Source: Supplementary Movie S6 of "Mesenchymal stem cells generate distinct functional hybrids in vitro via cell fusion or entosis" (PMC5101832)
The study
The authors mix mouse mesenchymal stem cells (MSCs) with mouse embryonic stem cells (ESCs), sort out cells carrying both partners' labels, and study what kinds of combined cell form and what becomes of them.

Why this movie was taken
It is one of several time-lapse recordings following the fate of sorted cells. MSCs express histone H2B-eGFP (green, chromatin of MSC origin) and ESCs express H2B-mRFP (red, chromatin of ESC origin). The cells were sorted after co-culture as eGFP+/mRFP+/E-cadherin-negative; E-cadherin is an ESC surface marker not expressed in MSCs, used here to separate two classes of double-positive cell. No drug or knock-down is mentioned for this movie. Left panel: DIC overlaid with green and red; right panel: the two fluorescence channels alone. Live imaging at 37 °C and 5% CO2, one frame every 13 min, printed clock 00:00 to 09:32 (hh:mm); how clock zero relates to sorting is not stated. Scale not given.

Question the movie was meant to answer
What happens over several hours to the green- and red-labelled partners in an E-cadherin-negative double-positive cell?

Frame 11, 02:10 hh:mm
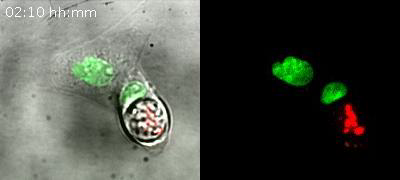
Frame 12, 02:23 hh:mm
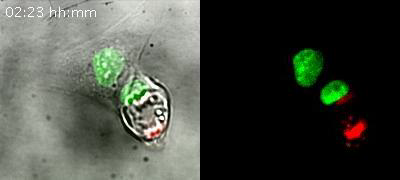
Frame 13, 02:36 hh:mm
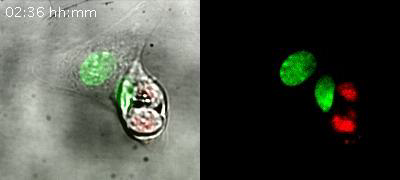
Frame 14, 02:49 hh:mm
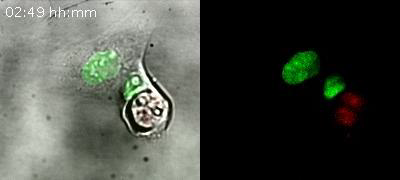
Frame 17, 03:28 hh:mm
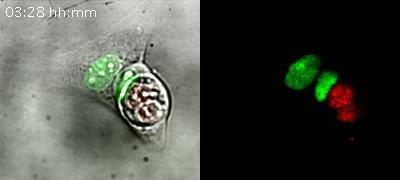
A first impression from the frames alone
The enclosed division looks unfaithful: an unaligned clump, unequal masses, then compact chromatin balls. Seen: a ball lies off the plate at 01:57, uneven lobes sit at one end at 02:10, specks lie near one anaphase mass at 02:23, and a side lobe is present at 02:36. The re-forming nuclei are unequal at 03:28. Compact bright pieces appear from 03:54, with several at 04:33. Known: crowding that blocks mitotic rounding can disturb chromosome capture and spindle orientation. Inference: confinement in the vacuole may cause missegregation and micronuclei, making cell-in-cell enclosure a source of aneuploidy for the inner cell. The ESC could equally have been damaged by sorting or light, or the balls may be apoptotic.

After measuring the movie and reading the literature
Swallowed stem cell divides, then bright chromatin balls
In the one filmed case, a stem cell trapped inside another cell divides into two, and about an hour and a half later very bright compact balls carrying its label are clear in the vacuole, but this single blurry recording cannot show that the division itself went wrong.

The decisive tests, a series of enclosed and free divisions with centromere, lamin and death markers, cannot be run here. There is 1 enclosed division, with 0 more in five other movies, so whether enclosure makes mitosis unfaithful cannot be told.

An embryonic stem cell (ESC) inside a mesenchymal cell condenses its chromatin at 01:18-01:31, is in anaphase by 02:23 and is two cells by 02:36. That enclosed ESCs divide is the authors' point.

What holds of the first reader's account: at 01:57 a ball sits off the main mass, about 15% of in-plane red, and at 02:10 the mass is still irregular. A 12-pixel spot at 02:23 and a faint lobe at 02:36 could be late chromosomes. From 03:54, unmistakably at 04:33, round bright balls appear; three at 04:33 hold about 40% of in-plane red.

What fails: the distal speck matches a red, green and blue granule present from the first frames. The unequal nuclei are not stable: the lower is twice the upper at 02:36, a third of it at 03:28, equal at 03:41. Total red changes up to fourfold between adjacent frames, so focus matters, and saturation before division prevents a mass balance.

The link from misalignment to balls is untested. Separate balls were not recognised by eye in frames 14-18, although the detector found one bright maximum at frame 15, which counts against a late origin. The balls vary in number and are brighter than the nuclei. This fits condensed or degrading ESC material (inference); S5 and Fig 2a show enclosed ESCs ending as red bodies and puncta. Two dim nuclei remain visible late, so micronuclei stay possible.

Comparisons are thin. One of one free red-only cell divided cleanly; one of one unenclosed heterokaryon showed unaligned chromatin, so disorder does not need a vacuole, though a hybrid is a poor match. Prometaphase to anaphase took 39-65 min enclosed against about 7 or 20 min free, because clock and legend disagree. This favours delay, but is one cell against one.

Of papers I opened, confinement disturbs mitosis, inner cells can divide, and cell-in-cell structures disturb host division. Inner-cell fidelity was not found. What is new is a hint from one cell.

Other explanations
1) Micronuclei from chromosomes missegregated in this mitosis (about 30%, including rival 2). For: off-plate ball at frame 10, spot at 12, lobe at 13, bright maximum at 15. Against: clear balls only from frames 19-20, more intense than the nuclei, 40% of in-plane signal at frame 22, changing number. 2) Missegregation caused by vacuole confinement (about 10%). For: prometaphase (frame 8) to visible anaphase (frame 12) spans 4 intervals, 39-65 min; the free S10 cell takes 4 frames (64 to 68), about 7 or 20 min by clock or legend. Both readings are shorter than the enclosed case, which favours delay, but it is 1 cell against 1, under different intervals. Against: n=1; the cell becomes oval and completes bipolar cytokinesis; sorting and light uncontrolled; disorder also occurs in an unenclosed heterokaryon. 3) Host lysosomal puncta of acid-stable mRFP (about 15%), as in S5. Against: balls lie within the vacuole outline by eye. 4) Focus or rotation making parts of intact nuclei look separate (about 5% for the balls; likely for the unequal nuclei). 5) Autofluorescence: not supported for the frame-22 balls (G 1-8; some later, weaker peaks have G up to 35), but it explains the distal speck.

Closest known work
Nearest opened: PMC7563411 (passages): inner cells may proliferate in the host, with a figure of an inner entotic cell in metaphase; aneuploidy is ascribed to the host. PMC5505699 (passages): mitosis drives entosis and inner-cell fates are scored; multinucleation is in hosts. PMC9816111 (passages): lagging chromosomes and micronuclei in cell-in-cell brain progenitors, but the dividing cell is the outer one. PMC7423972 (passages): artificial confinement impairs chromosome capture, delays mitosis, gives multipolar division; same proposed mechanism. PMC5511046 (passages): misalignment, lagging chromosomes and micronuclei in unenclosed human ESCs after ABR loss. Not opened, abstract only: PMC6076230 (host division disrupted), PMC13482099, PMC7822940. Left as new: only a suggestive look, in 1 cell, at the fidelity of the inner cell's own mitosis.

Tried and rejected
Daughter DNA by red sum: ratio reverses and focus swings total red up to 4-fold. All specks as chromatin: the distal one is a multi-colour granule. 99th-percentile/median red as a ball score: main reaches 3.7, S4/S7/S8 1.8-2.3, but the main movie already gives 2.3-2.5 at frames 13-15, so it does not date the balls cleanly and scales differ. Blob sums at frames 11 and 24 merged with nuclei and were not used. Mitotic timing against S10: clock and legend differ threefold; the direction favours delay, 1 against 1.

